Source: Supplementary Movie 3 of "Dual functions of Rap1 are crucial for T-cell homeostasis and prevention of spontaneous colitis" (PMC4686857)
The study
The authors delete or knock down Rap1a and Rap1b in mouse T cells and a lymphoid cell line, and test how the cells interact with vessel-wall cells or purified ligands under flow, and how they home in mice.

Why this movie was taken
It is the control half of a pair; the next movie shows Rap1-deficient T cells. Naive mouse T cells with floxed but intact Rap1a/b (Rap1 f/f) are perfused in a flow chamber over a monolayer of LS12, a human endothelial line. According to the methods and figure legend, LS12 was made to express mouse ICAM-1 and pre-treated with TNFα, and flow was 2 dyne per square cm at 37 °C. The text suggests no chemokine (CCL21) was added, but the caption does not say so. Single panel, phase contrast, no fluorescent marker. The methods give a ×10 objective and 3.3-ms recording intervals; whether the movie keeps that interval is unsure. No clock or scale bar is visible in the two frames supplied.

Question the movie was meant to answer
How do control naive T cells behave on the endothelial layer under flow: do they interact with it, how often, in what way and at what speed?

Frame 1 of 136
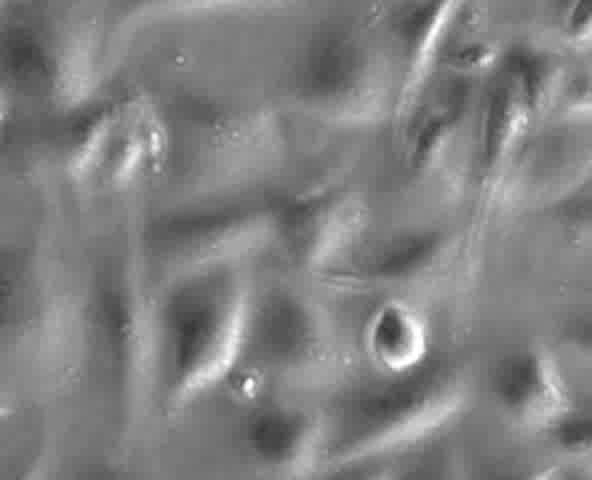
The system is a model of a lymph-node vessel wall: a TNFα-activated endothelial monolayer carrying mouse ICAM-1, with naive T cells swept across it by flow. In vessels, a T cell is first caught by fast-forming, short-lived bonds, typically L-selectin on its microvilli binding sugar ligands on the endothelium. Each bond breaks under the drag while new ones form ahead, so the cell rolls far slower than the fluid. The integrin LFA-1 binding ICAM-1 can slow rolling further and, once activated (classically by chemokine signalling through Rap1), arrest the cell. These T cells keep their Rap1, so they set the baseline of capture, rolling and arrest; if no chemokine was added, widespread firm arrest is not expected.

The endothelial cells form a spread, apparently continuous layer, their thicker bodies and edges standing out as elongated ridges. One compact, rounded cell with a bright phase halo lies among them. It is nearly as wide as the endothelial bodies, far larger than a naive T cell of about 6 µm should be, so it is more likely an endothelial cell that has rounded up. The smaller, irregular refractile body beside a neighbouring endothelial ridge is more likely debris. A short streak just entering at the upstream edge is probably a T cell in the flow; its displacement relative to the fixed endothelial landmarks will show whether it drifts freely or is held.

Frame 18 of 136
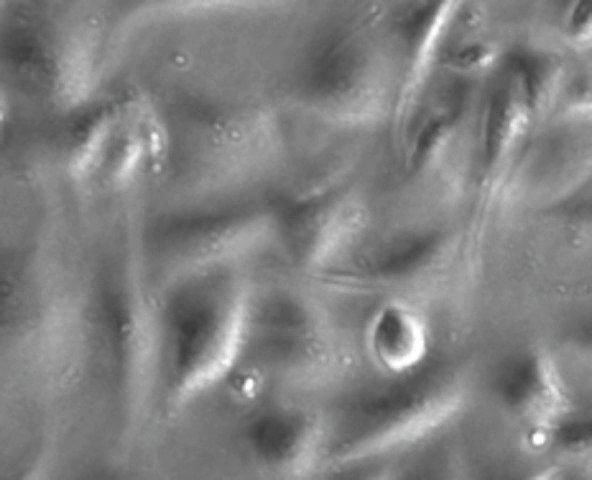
The endothelium has caught a passing T cell, which now rolls along it. The cell first travels near the wall as a short streak, about five of its own diameters per frame. Over the endothelial ridge below the large rounded cell it brakes abruptly: its next steps are about 2.4 and then 0.6 diameter, and it becomes sharp and round with a clear halo. From there it averages about 1.1 diameters per frame to the edge of the next endothelial cell, in uneven steps of about 0.6 to 1.5, its image doubling once as if it paused, jumped and paused.

A second T cell enters at nearly the same pace and crosses the field without slowing, so the flow did not fall. The same cell losing some four-fifths of its speed between two frames therefore points to tethers, probably L-selectin on sugar ligands, perhaps with brief LFA-1–ICAM-1 contacts, enough to brake it but not arrest it. The raised ridge may have helped by bringing the endothelium within microvillus reach. Other cells pass as longer, fainter streaks, probably higher in the stream. The large rounded cell, three to four times the roller's width, stays fixed, as expected of an endothelial cell.

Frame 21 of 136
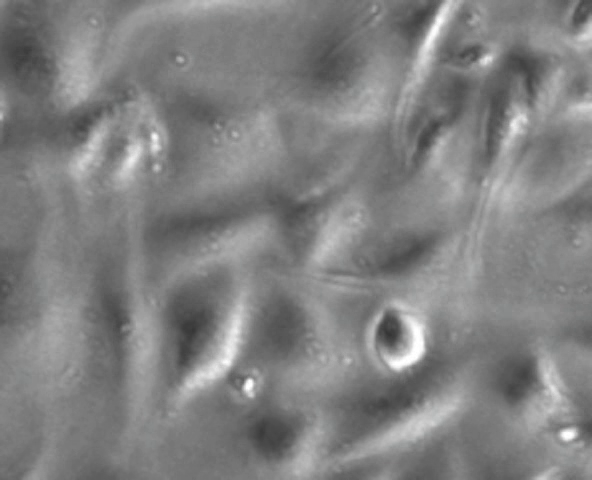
The T cell has slowed but still not arrested, which strengthens the case for rolling. From the foot of the endothelial ridge it creeps onto the neighbouring cell edge by roughly three-quarters of its own diameter per frame, less than its earlier average of about one, and its steps are slightly uneven. Faint, long streaks, probably unbound cells higher in the stream, still sweep past, so the flow has not stopped. The likely cause is a few more bonds sharing the drag, probably L-selectin and perhaps weak LFA-1–ICAM-1 contacts, each failing before it can hold the cell. Slower local flow beside the raised endothelial edge could also contribute. Its slight elongation along the flow may be bond-stretched deformation or exposure blur.

Absolute speed depends on frame interval: for a cell about 6 µm wide, 33 ms would give about 140 µm/s, whereas 3.3 ms would give about 1.4 mm/s. In another flow-chamber study, cells below 375 µm/s at 1.5 dyne per square cm were scored as rolling and free cells moved at roughly 1.6 mm/s [PMC5663538]. Rolling therefore fits the longer interval.

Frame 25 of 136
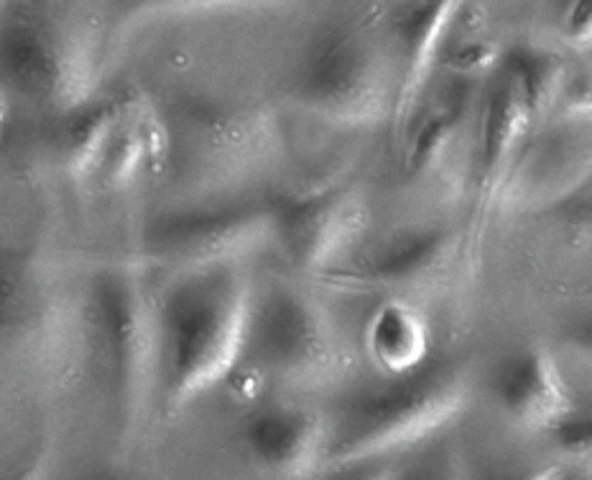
The tracked T cell keeps moving and leaves the field without arresting, so its contacts braked it but never became a lasting hold. After the slow creep, its next step is at least about one diameter, putting it partly out of view. One frame later it is gone, exposing the endothelial edge it had covered. The unevenness suits a few tethers sharing the load, probably through L-selectin, with the cell lurching as one fails. It left too soon to tell continued rolling from full release, and faster flow beyond the raised endothelial edge could also explain the longer step.

An untethered cell later sweeps past upstream as a faint streak at least six or seven T-cell widths long, so it travels several times faster than the tracked cell. Its blur suggests that it lies higher in the stream, so part of that difference is the flow profile rather than adhesion. The endothelium and the large rounded cell stay put.

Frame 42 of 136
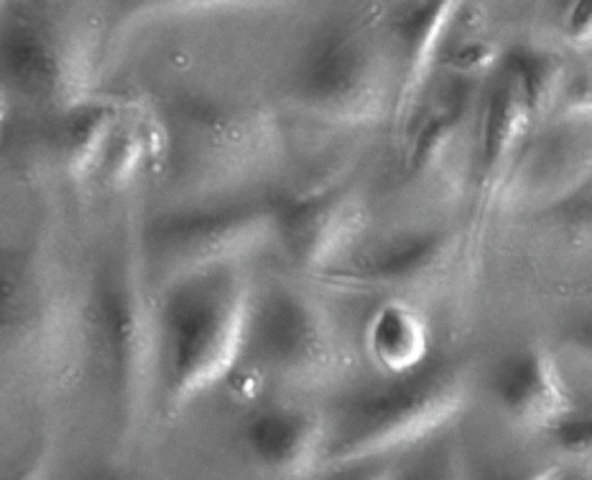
No T cell is seen to settle or roll on the endothelium over this interval, so capture looks like an occasional event even with Rap1 intact. At least nine T cells pass, all as drawn-out streaks, which fits cells carried too high or too fast for their microvilli to form a bond that lasts. A roller as slow as the earlier one would need many frames to cross the field and should have been noticed, whereas a tether lasting only a frame or two could be missed. No firmly attached T cells have accumulated, which is consistent with LFA-1 staying mostly inactive if no chemokine was added.

In the current frame, a sharper streak lies along the rim of the ridged endothelial cell upstream. It is probably a T cell passing close to the wall, but it entered at the upstream edge only one frame earlier and has already advanced about seven of its own diameters, so no bond has visibly braked it so far. The endothelial cells and the large rounded cell do not move.

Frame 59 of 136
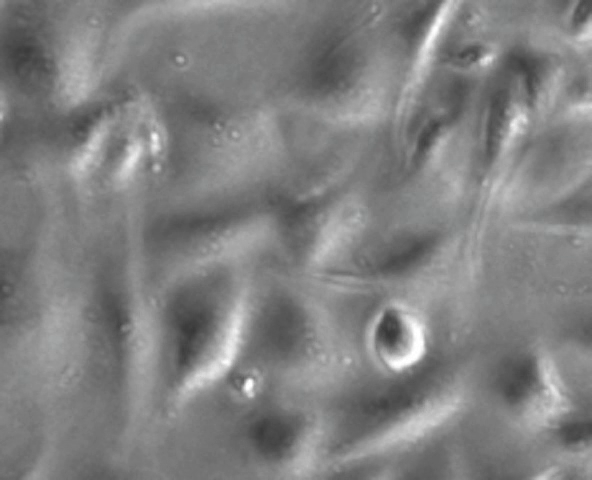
The T cells continue to be carried past without any seen to hold on, so capture remains occasional. The cell that skimmed the ridged endothelial cell keeps a steady seven to eight of its own diameters per frame across the monolayer and over the ridges downstream, so that close approach produced no visible tether. At least five more passages appear as streaks at different places, including one at the downstream edge now. Those that can be followed advance faster, about 12 diameters per frame, and are probably higher in the stream. A very brief tether on any of them cannot be excluded.

These advances also bear on timing. For 6-µm cells at 33 ms per frame they mean roughly 1.4 to 2.2 mm/s, plausible for unbound cells within about ten micrometres of the wall at this shear. At 3.3 ms they would mean 14 to 22 mm/s, which would require cells many tens of micrometres up and probably far blurrier. This again favours the longer interval, and rolling for the tracked cell.

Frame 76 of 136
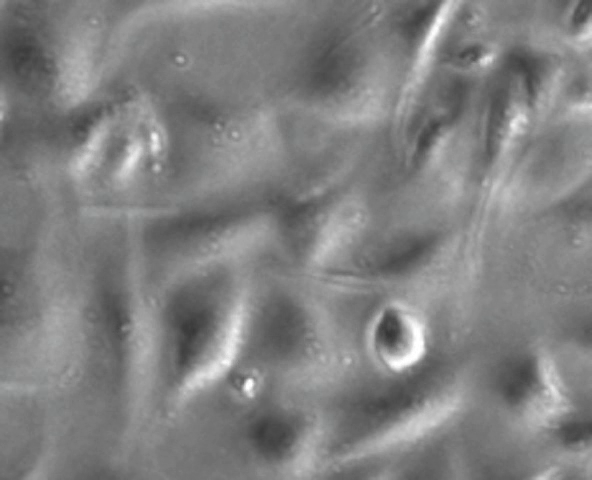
The T cells are still being carried past without being caught, so at just over half of the movie the one slow cell remains the only convincing interaction. At least ten more pass as streaks, singly or in pairs, at different places over the monolayer, and none leaves a cell behind.

The streak now crossing upstream, just below the ridged endothelial cell, is straight and evenly bright and has advanced about ten T-cell diameters since the previous frame. A cell that paused on a tether during the exposure should leave a brighter spot or a shortened trail, so this one probably formed no lasting bond here. An earlier one moved about fifteen diameters per frame and was therefore probably higher in the stream. For 6-µm cells at 33 ms, those speeds, about 2 to 3 mm/s, would put the cells' undersides roughly three to ten micrometres above the wall, beyond the reach of most microvilli. Probably few cells come close enough for Rap1 or any adhesion receptor to matter. The endothelium is unchanged.

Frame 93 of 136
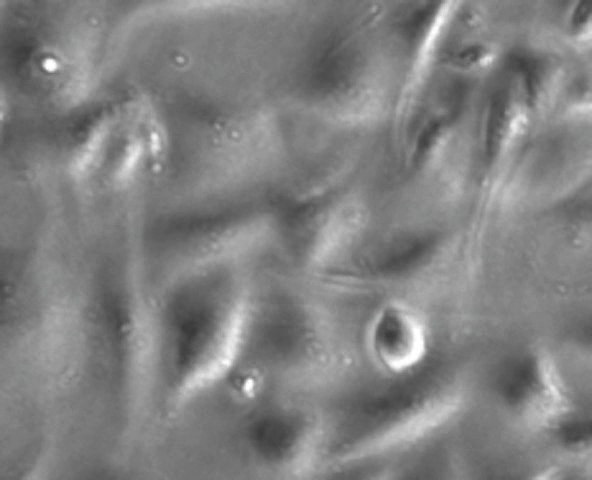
A second T cell has been caught by the endothelium and is probably rolling: a sharp, round cell now lies upstream, above the ridged endothelial cell. It was already slow when it came into view at the upstream edge two frames earlier, and has since advanced about 1.7 and then 1.1 of its own diameters, so it was captured before entering the field and is still losing speed.

Its outline shortens from slightly drawn out to round with almost no blur, whereas unbound cells passing in this interval advance about eight to fourteen diameters per frame as long trails. It therefore moves many times slower than they do, and for a 6-µm cell at 33 ms its 200 to 300 µm/s is probably below free transport at the wall. Short-lived tethers, most likely through L-selectin, are the likely brake. It has not yet stopped, so LFA-1-mediated arrest is not shown; its next displacement will tell.

At least seven other cells pass without stopping, so capture remains a minority outcome even with Rap1. The endothelium is unchanged.

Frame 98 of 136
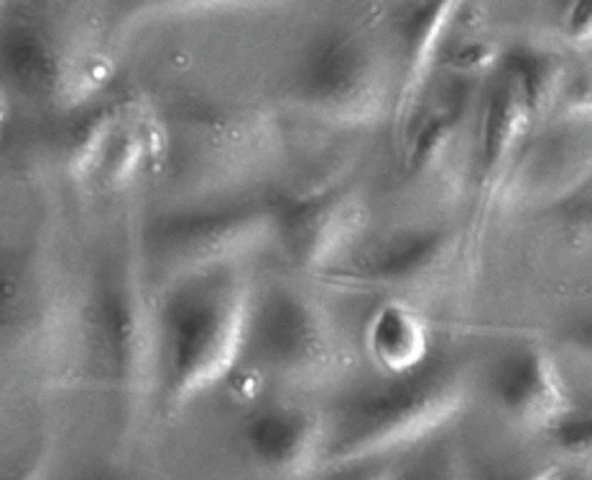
The second T cell is rolling: it never detaches or arrests, and advances about four of its own diameters toward the next endothelial ridge. Its steps are uneven, about 0.8 to 1.2 diameters at first, then under half, then lengthening to about 0.8. At the first step its outline doubles, as if it paused, jumped and paused within one exposure, although frame blending could mimic this. Such jerkiness fits a few tethers, probably L-selectin, each failing before LFA-1 can secure arrest.

One probable unbound cell can be followed as aligned streaks across the last three frames, covering about fourteen T-cell diameters per frame, nearly twenty times faster than the roller. For 6-µm cells at 33 ms, that means about 2.6 mm/s versus 140 µm/s, the latter well below expected free near-wall speed.

Once the cell's own width is subtracted, its streaks span only about half of each advance, so the exposure fills about half of each frame interval and streak length alone understates speed.

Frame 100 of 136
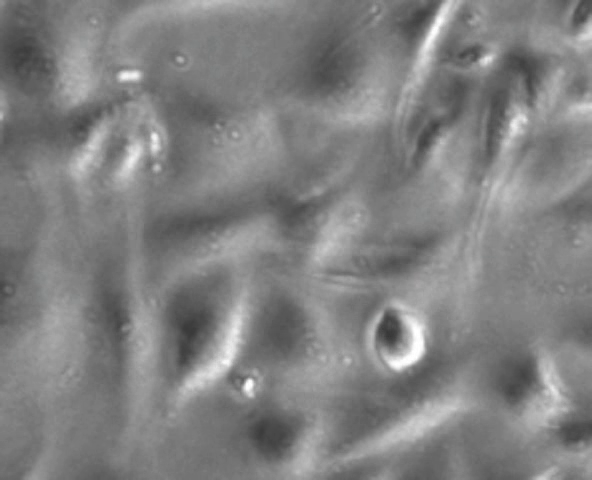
The rolling T cell is speeding up, so its hold on the endothelium is probably weakening as it skirts the top of the ridged endothelial cell. It advances about 0.8 of its own diameter, then roughly 1.6, and its outline lengthens from nearly round to about twice as long as wide. For a 6-µm cell at 33 ms, that is about 150 then 300 µm/s, approaching but probably still below free near-wall speed. The likely cause is that tethers, probably L-selectin, are breaking faster than new ones form. Faster flow around the raised endothelial cell would also increase drag and bond breakage; the cell's path bends slightly there.

Its stretched image is probably mainly motion blur, with faintly brighter ends that could mean two brief pauses. The next step will show whether it escapes or is re-tethered; LFA-1 has clearly not arrested it. Unbound cells still pass as far longer, fainter streaks.

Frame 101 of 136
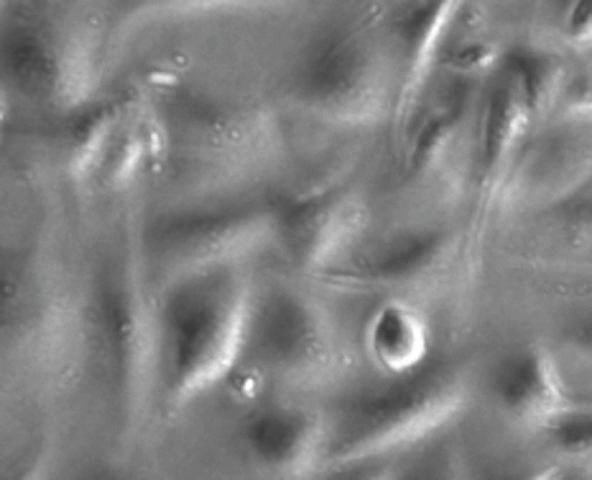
The T cell has probably lost most or all of its hold on the endothelium. It advances about 2.5 of its own diameters in one frame, after steps of roughly 0.8 and 1.6, and passes the top of the ridged endothelial cell without being caught again. For a 6-µm cell at 33 ms, that is about 450 µm/s, within the range expected for an untethered cell moving just above the wall at this shear. Its trail is longer and fairly evenly bright, with no sign of the earlier pauses, which fits smooth transport rather than successive tethers.

The likely sequence is that the few remaining bonds, probably L-selectin, broke under drag faster than replacements formed. Faster flow beside the raised endothelial cell may have helped, and a last weak tether cannot be excluded. The cell remains far slower than the unbound cells seen as long, faint streaks, so it is probably still close enough to the wall to re-tether. LFA-1 gave no lasting hold.

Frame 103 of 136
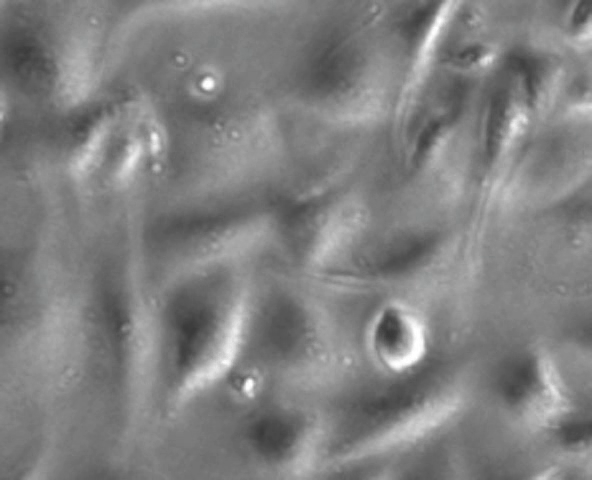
The T cell has been caught again: it escaped its first set of bonds but stayed close enough to the endothelium for a new tether to form. It advances about two of its own diameters, then about one and a half. Its trail shortens over the same frames until it appears as a sharp, round cell with a clear halo, on flatter endothelium just past the ridged cell. With so little blur, it must have been nearly still during this exposure, so most of the last step probably came before it. For a 6-µm cell at 33 ms, the average speed falls from roughly 400 to 300 µm/s, and the speed during the exposure is far lower.

Such abrupt braking fits a new bond, probably L-selectin, perhaps helped by LFA-1 on ICAM-1. Slower flow behind the raised cell could help but should not nearly stop it. An unbound cell still streaks past one frame earlier, so a flow halt is unlikely. The release I inferred was therefore brief or incomplete. The next displacement will separate a pause from arrest.

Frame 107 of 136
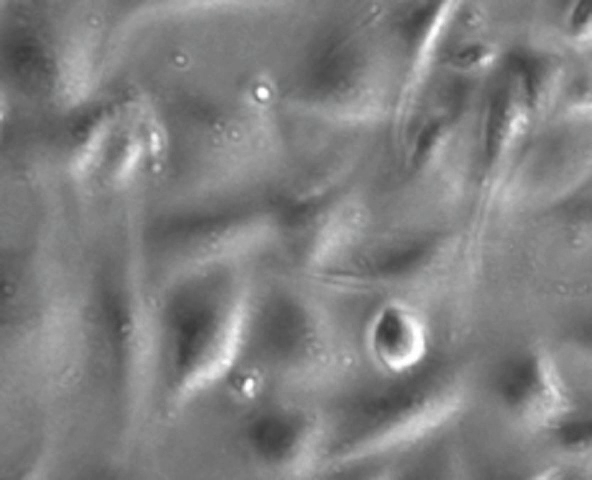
The T cell's new hold does not become arrest: it creeps, breaks loose and is caught a second time. It advances only about 0.3 of its own diameter in each of the first two steps, staying sharp and round, roughly 50 µm/s on the earlier scale and its slowest yet. It then jumps about 1.7 diameters, its image drawn into a short bar with brighter ends. A similar step follows (together roughly 300 to 350 µm/s on average), but it is round again now, so it must have braked before this exposure.

Creep, surge and braking on flatter endothelium fit a few tethers, probably L-selectin, sharing the load, failing and being replaced; sheltered flow explains this poorly. The bar's bright ends could mark two brief pauses, though frame blending could mimic them. Transient LFA-1–ICAM-1 contacts might aid the creep, but evidently gave no lasting hold. Faint streaking still suggests unbound cells passing. The next step will show whether this tether lasts.

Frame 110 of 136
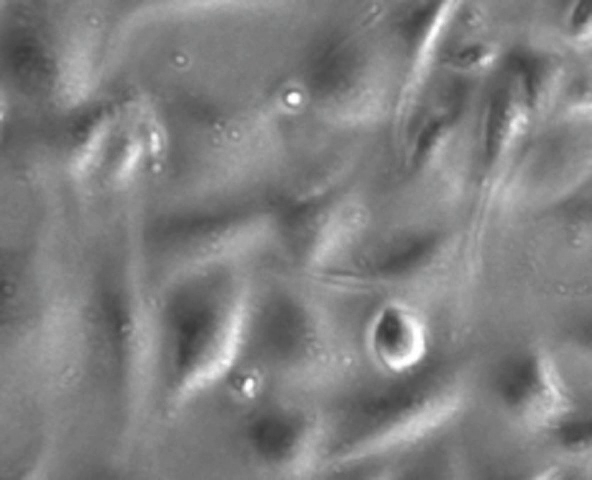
The T cell's new tether holds only briefly, and the cell then slips and is caught a third time, so it is rolling in a stick-and-slip way rather than arresting. It creeps about 0.2 of its own diameter while staying sharp and round, then advances about 0.9 and 1.2 diameters: roughly 40, 160 and 220 µm/s on the earlier scale. During the first slip its image is a short bar with brighter ends, and it is round with a clear halo again now, so it was nearly still for this exposure.

Catches at several sites along one path suggest that the endothelium offers ligand repeatedly and that the cell stays within microvillus reach between tethers. The bonds are probably L-selectin's, with LFA-1 on ICAM-1 adding at most transient help. The bar's ends may mark two brief holds about one diameter apart, or blended frames. No unbound cell passes clearly here, but the slips themselves show that flow still pulls on the cell. The endothelium is unchanged.

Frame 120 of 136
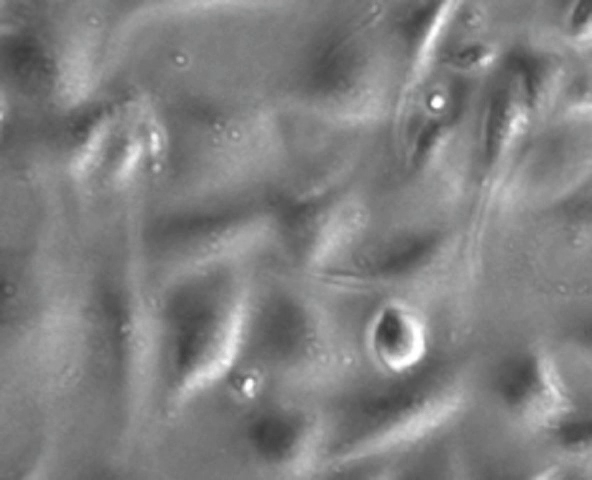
The T cell keeps rolling, so its third catch also fails to become arrest and the tethers continue to turn over. It first advances about 0.7 to 1 of its own diameter per frame, speeds up to about 1.5 to 1.7 for four frames as it approaches and reaches the thin endothelial ridge ahead, then slows in the hollow beyond to about 0.7, 1.0 and finally only 0.3. On the earlier scale that is roughly 130 to 190, then 300, then down to about 60 µm/s. Its image lengthens during part of the run and is round and sharp again now, so it is probably nearly still in this exposure.

The slowing suggests that new bonds, probably L-selectin's, formed around the ridge, though sheltered flow behind it could contribute. Over this interval the cell covers about eleven diameters, yet stays far slower than unbound cells, of which only faint streaks appear. Such persistence suggests repeated re-tethering; any LFA-1–ICAM-1 contacts remain too weak or brief to stop it, as expected without chemokine.

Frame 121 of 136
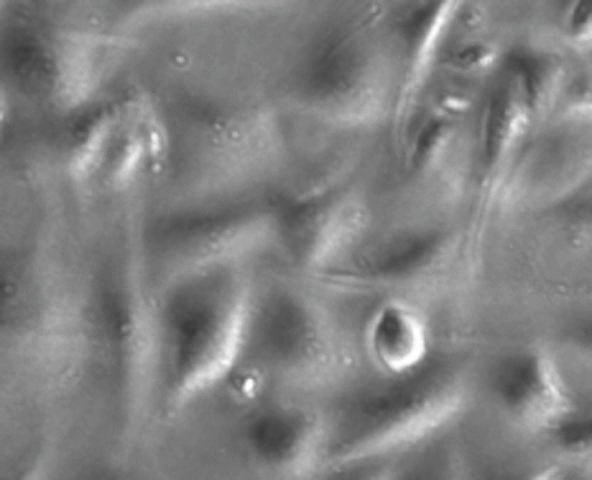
The T cell has slipped from the hold that nearly stopped it in the hollow past the thin endothelial ridge, so that catch lasted only briefly and stick-slip rolling continues. It advances about 1.4 of its own diameter, roughly four times its last step and about 250 µm/s on the earlier scale. Its image stretches from round to nearly twice as long as wide, without clearly brighter ends, suggesting smooth travel rather than two pauses. If exposure fills about half of the interval, the blur matches steady motion at this speed, so release probably came early in the interval.

The likely cause is loss of one or a few load-bearing bonds, probably L-selectin's. Because this speed is still little more than half that of the earlier, apparently untethered run, remaining or fleeting bonds may still brake the cell, although shelter near the ridge could also slow it. LFA-1 again gave no arrest. Long, faint streaks elsewhere show unbound cells still passing; the endothelium is unchanged.

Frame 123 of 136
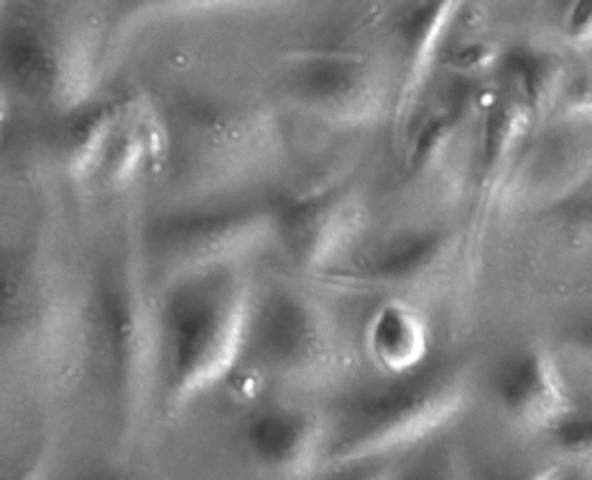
The T cell has been caught again at the foot of the next endothelial ridge, so stick-slip rolling continues. It advances about 1.7 of its own diameter, then only about 0.8 (roughly 310, then 145 µm/s on the earlier scale). Its image shortens from a stretched bar to a slightly elongated spot, then a sharp round cell with a clear halo, so it is nearly still in this exposure.

An untethered cell passing upstream provides a control: it advances about eight to nine T-cell diameters in both intervals, roughly 1.5 mm/s, so the flow has not dropped. Local braking is therefore the better explanation, probably new L-selectin tethers carrying the drag, with LFA-1–ICAM-1 a possible minor helper. The last step also bends slightly sideways, which may reflect an off-centre tether or flow deflected by the ridge; shelter there could contribute to the slowing. Whether this becomes arrest depends on the next displacement, but every earlier catch failed within a few frames.

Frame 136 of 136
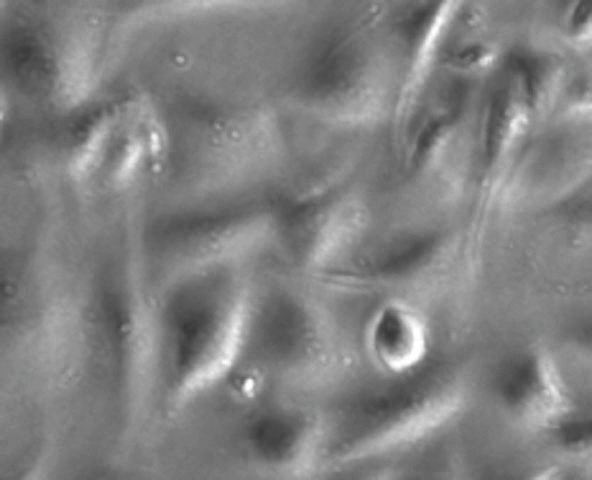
The second T cell breaks free at the ridge, is braked at least once more beyond it, and leaves the field without arresting. It advances about 1.7 to 1.9 of its own diameters per frame over the ridge, drawn into a bar, then becomes sharp and round and moves only about 0.9 diameter near the downstream edge. It is gone two frames later, so this last catch, probably by L-selectin, also failed. Unbound cells then cross, one at roughly nine to ten diameters per frame, so flow persisted, and none is caught in the remaining frames.

From first sighting to exit, the roller averaged about 1.2 diameters per frame, roughly 215 µm/s if frames are 33 ms apart and the cell is 6 µm wide. These Rap1-intact cells thus give a baseline of two convincing rollers among many non-interacting cells: intermittent, jerky rolling without firm arrest, as expected if chemokine is absent. In other work, inactive Rap1-GDP restrains lymphocyte rolling by activating the kinase LOK, which phosphorylates ERM proteins under the membrane [PMC7413538], so sparse rolling may partly reflect Rap1 itself. This movie alone cannot show that, and sheltered flow may explain some of the slowing.

